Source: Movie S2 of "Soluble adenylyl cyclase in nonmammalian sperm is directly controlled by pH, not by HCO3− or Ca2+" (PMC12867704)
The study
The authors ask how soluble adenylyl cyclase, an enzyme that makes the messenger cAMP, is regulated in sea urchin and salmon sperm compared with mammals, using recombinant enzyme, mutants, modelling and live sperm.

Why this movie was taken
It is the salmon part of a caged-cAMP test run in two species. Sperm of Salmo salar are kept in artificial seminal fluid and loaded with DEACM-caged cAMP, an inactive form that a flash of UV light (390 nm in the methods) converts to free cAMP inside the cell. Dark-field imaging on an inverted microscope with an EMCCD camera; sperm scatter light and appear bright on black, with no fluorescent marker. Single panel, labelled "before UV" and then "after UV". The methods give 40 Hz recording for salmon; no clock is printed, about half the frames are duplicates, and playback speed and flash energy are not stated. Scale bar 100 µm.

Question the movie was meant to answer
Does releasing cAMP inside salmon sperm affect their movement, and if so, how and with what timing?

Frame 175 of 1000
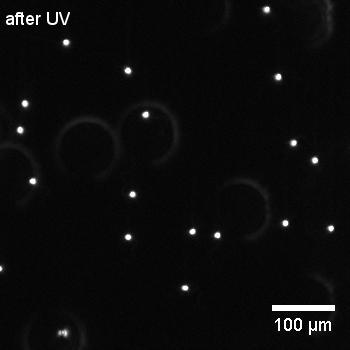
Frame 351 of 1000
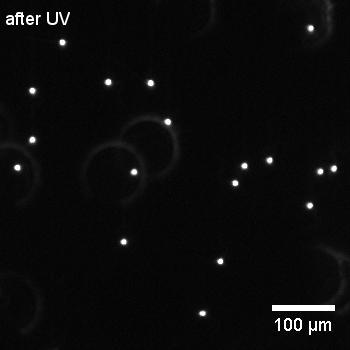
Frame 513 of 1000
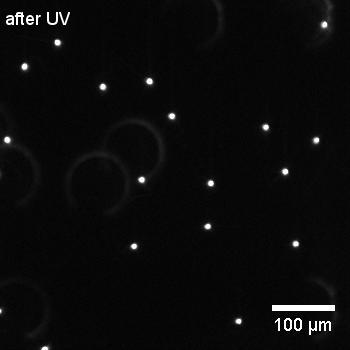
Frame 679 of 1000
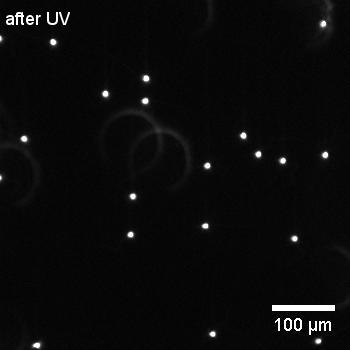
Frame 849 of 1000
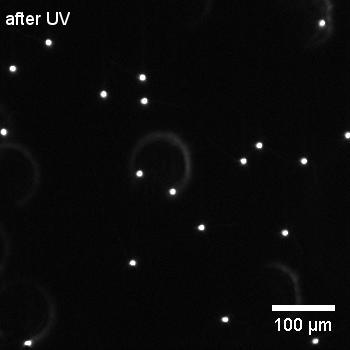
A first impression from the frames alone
Swimming ends by itself although the cells never left seminal fluid. Frames: nearly all sperm start after the flash. They then slow and stop one by one, until 15 of 19 focused heads are at rest near frame 999. No lasting restart is seen, and several stopped cells have straight tails. Knowledge: the short life of salmonid sperm in fresh water is often blamed partly on osmotic damage as well as ATP depletion. Inference: these cells had no fresh-water shock, so an osmotic insult is not needed to end the bout. The limit is probably intrinsic, such as cAMP removal, dephosphorylation or ATP depletion. If real time were known, the bout length could be compared directly with the fresh-water bout.

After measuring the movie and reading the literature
Light-started salmon sperm stop swimming after ~20 seconds
In this one movie, salmon sperm switched on by a light-released messenger without leaving seminal fluid mostly came to rest within about 22 seconds (15 of 18 heads at rest at the end, 12 of them seen to swim and then stop); the source paper already reports, plots and explains this, and the cause of stopping was not tested.

What could not be tested comes first. This single salmon movie has no second flash, no phosphodiesterase inhibitor and no measure of ATP or viability, so the cause of stopping is untested. The only other movie, of sea urchin sperm, cannot test repetition because those cells never start.

What is seen is solid. Salmon sperm rest in seminal fluid until a flash releases cAMP inside them. Here 26 of 27 heads left rest between frames 107 and 151. At the end 15 of 18 heads were at rest: 12 were followed from swimming to a stop, one never started and two were at rest when first tracked. Median step of the moving cells fell from 22.5 to about 14 µm per kept frame by frame 760. Three restarts or flickers occurred and all ended at rest.

Some measurements cut against a tidy story. Only 4 of the 26 starters were tracked unbroken from before the flash to a stop, because cells left the field or tracks broke. Two other starters were still moving when last seen. At least four cells stopped abruptly, and one swimmer hardly slowed late in the movie. Two of nine stopped cells barely drifted, so sticking to glass is not excluded for them; seven of nine did drift.

Matching projections to Fig. 5E suggests kept frames about 50 ms apart. The 12 stops then fall 3.6-20.1 s after the flash, and the movie's frame-difference score halves at about 17 s, near Fig. 5F.

The paper already states that sperm swam for approximately 20 s before becoming immotile again, plots it, and proposes cAMP breakdown and phosphatase action. The first reader's addition, that an osmotic insult is not needed, is fair for the cells counted, but not new: trout sperm activated in isotonic saline also have a finite bout, 67 s against 47 s in water.

An intrinsic limit is my best explanation (about 75%), but lost cAMP drive and ATP shortage cannot be told apart. Fig. 5F points both ways: the plateau lasts longer at higher doses, as clearance predicts, yet the curves converge late, as a downstream limit predicts. A second flash to stopped cells would help decide.

Verdict: real, partly well interpreted, already in the source paper, low interest.

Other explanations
1) UV photodamage (about 9%): for, no viability test or second flash found. Against, a 5 ms flash, and no earlier stop at the highest dose in Fig. 5F.
2) Dark-field light damage (about 6%): illumination was continuous and not varied in anything I read; untested.
3) Sticking to glass (about 10%): for, several abrupt stops, and 2 of 9 stopped cells with a drift measurement moved only 0.6-1.2 µm sideways in 3 s. Against, the other 7 of 9 drifted 2.7-6.7 µm leftward, unequally, like the never-started cell (5.2 µm). Stage drift was not measured separately.
4) Swimmers merely leaving the field: cannot explain the 12 tracked stops, but does bias the resting fraction upward.
5) Clearance of uncaged cAMP alone versus dephosphorylation or ATP shortage: not separable; Fig. 5F has features for and against.
6) ATP depletion: cited for trout and carp in PMC6815267, not measured here.

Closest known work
PMC12867704 (source, opened): same movie, bout length and signal-loss explanation. Left over: only the osmotic remark and per-cell stop times.
PMC8430650 (opened), nearest other paper: rainbow trout sperm activated in isotonic saline or ovarian fluid also have a finite bout; estimated longevity about 47 s in water, 67 s in isotonic saline, 74 s in ovarian fluid. Same: a bout that ends without osmotic shock. Differs: change of medium as trigger, trout, no uncaging. This removes the osmotic remark as something new.
PMC6815267 (opened): cites Christen 1987 and Perchec 1995 for ATP depletion slowing trout and carp sperm; those originals were not opened.
PMC4298566 (abstract only): light-made cAMP speeds the beat of mouse sperm; no fish.

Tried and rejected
Small-gate tracking lost swimmers and was replaced. Treating kept frames as 25 ms apart was rejected: 49 pre-flash frames would be too short for the '2 s pre' panel, and the projections match Fig. 5E only at about 50 ms. The sea urchin movie as a repeat was rejected. Narrowed on re-checking: 'cells slow before they stop' holds for the population and some cells, not all. Straight tails: faintly visible beside some stopped heads, too dim to score beating. A last search for uncaging in fish could not be run.

